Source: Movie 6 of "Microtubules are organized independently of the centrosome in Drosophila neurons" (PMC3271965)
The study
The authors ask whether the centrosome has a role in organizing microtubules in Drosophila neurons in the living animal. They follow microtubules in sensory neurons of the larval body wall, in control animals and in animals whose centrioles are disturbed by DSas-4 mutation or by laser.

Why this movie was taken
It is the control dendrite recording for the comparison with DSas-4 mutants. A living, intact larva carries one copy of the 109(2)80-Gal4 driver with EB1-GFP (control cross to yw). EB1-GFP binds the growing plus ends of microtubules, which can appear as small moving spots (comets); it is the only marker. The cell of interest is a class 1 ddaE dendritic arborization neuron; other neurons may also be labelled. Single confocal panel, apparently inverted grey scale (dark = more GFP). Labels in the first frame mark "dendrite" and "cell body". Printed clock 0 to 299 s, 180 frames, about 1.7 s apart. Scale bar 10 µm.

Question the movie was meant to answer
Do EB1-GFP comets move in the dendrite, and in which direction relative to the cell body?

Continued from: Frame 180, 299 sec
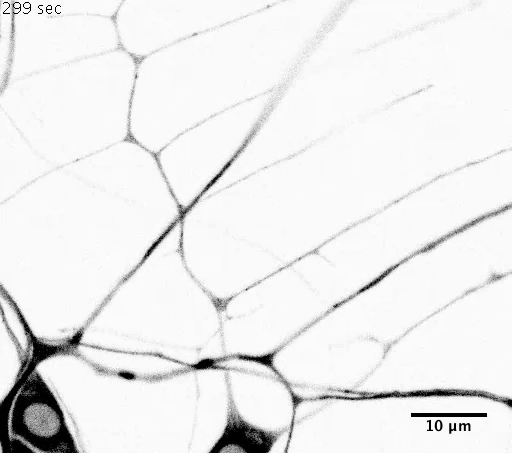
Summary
DdaE senses the body wall through a dendritic arbor supplied along microtubule tracks, whose polarity helps set which way motor-driven cargo travels. EB1-GFP fills the cytoplasm and concentrates at growing plus ends, so spots that move along a branch report growth direction. Comets run toward the cell body in the trunk throughout, at about 0.07 to 0.2 µm/s; one travelled nearly 29 µm from the distal trunk to the crossing between about 50 and 270 s. In most side branches, comets run inward to the trunk at about 0.05 to 0.17 µm/s. At one branch point a side-branch comet arrived at about 82 s, and a comet then left up the trunk, away from the soma, covering about 13 µm by 200 s and passing a soma-directed comet on the way. Meanwhile the living body wall repeatedly moved in depth, most strongly near 12, 182, 219 and 283 s, blurring branches that then returned unchanged, with the comets farther along. Branch points, the short spur and the neighbours' varicosities stayed in place for five minutes, so microtubules grew inside a stable dendrite, with no visible branch extension or retraction.

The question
Yes. EB1-GFP comets move in the ddaE dendrite, and most move toward the cell body, so most growing plus ends point that way. At least a dozen runs in the trunk do so, and the side branch joining the first branch point carries a steady series of inward comets. The polarity is not uniform. One trunk comet clearly moves away from the soma, a fainter one creeps outward above the first branch point at 16 to 70 s, and a side branch that appears to leave at the crossing shows outward-moving spots. In other work, this neuron's trunk has under 5% (PMC3570434) or about 10% (PMC7067398) plus-end-out microtubules, so a few exceptions are expected in a control. The movie contains no centriole disturbance, so it does not test the centrosome's role by itself.

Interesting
1. Growing ends meet a choice at branch points. Twice, at about 54 and 118 s, a comet left the branch point above the crossing toward the soma just after a side-branch comet arrived; farther out, at 82 to 97 s, one apparently turned away. In other work, kinesin-2 with Apc and EB1 steers ends toward the soma (PMC5940173), so the last may be a steering failure. I am confident of the directions, less so that the arriving and leaving ends are the same. Faster imaging with kinesin-2 or Apc knockdown would test it.

2. Not every comet at a branch point starts there: the one crossing the trunk at 20 to 46 s came from farther out. In other work, nucleation sites do concentrate at branch points (PMC7067398), so both may occur. Co-imaging γ-tubulin and scoring where comets first appear would separate arrival from birth.

3. The side branch that appears to leave at the crossing has spots drifting outward at about 0.02 µm/s near its base and 0.05 to 0.1 µm/s near its tip. The tip runs are probably plus-end-out growth; the slow one could be transported material. Confidence is moderate. A swelling beside the trunk's spur stays fixed while comets pass it, so it is probably local cytoplasm. A cytoplasmic marker and mitochondrial labelling would help with both.

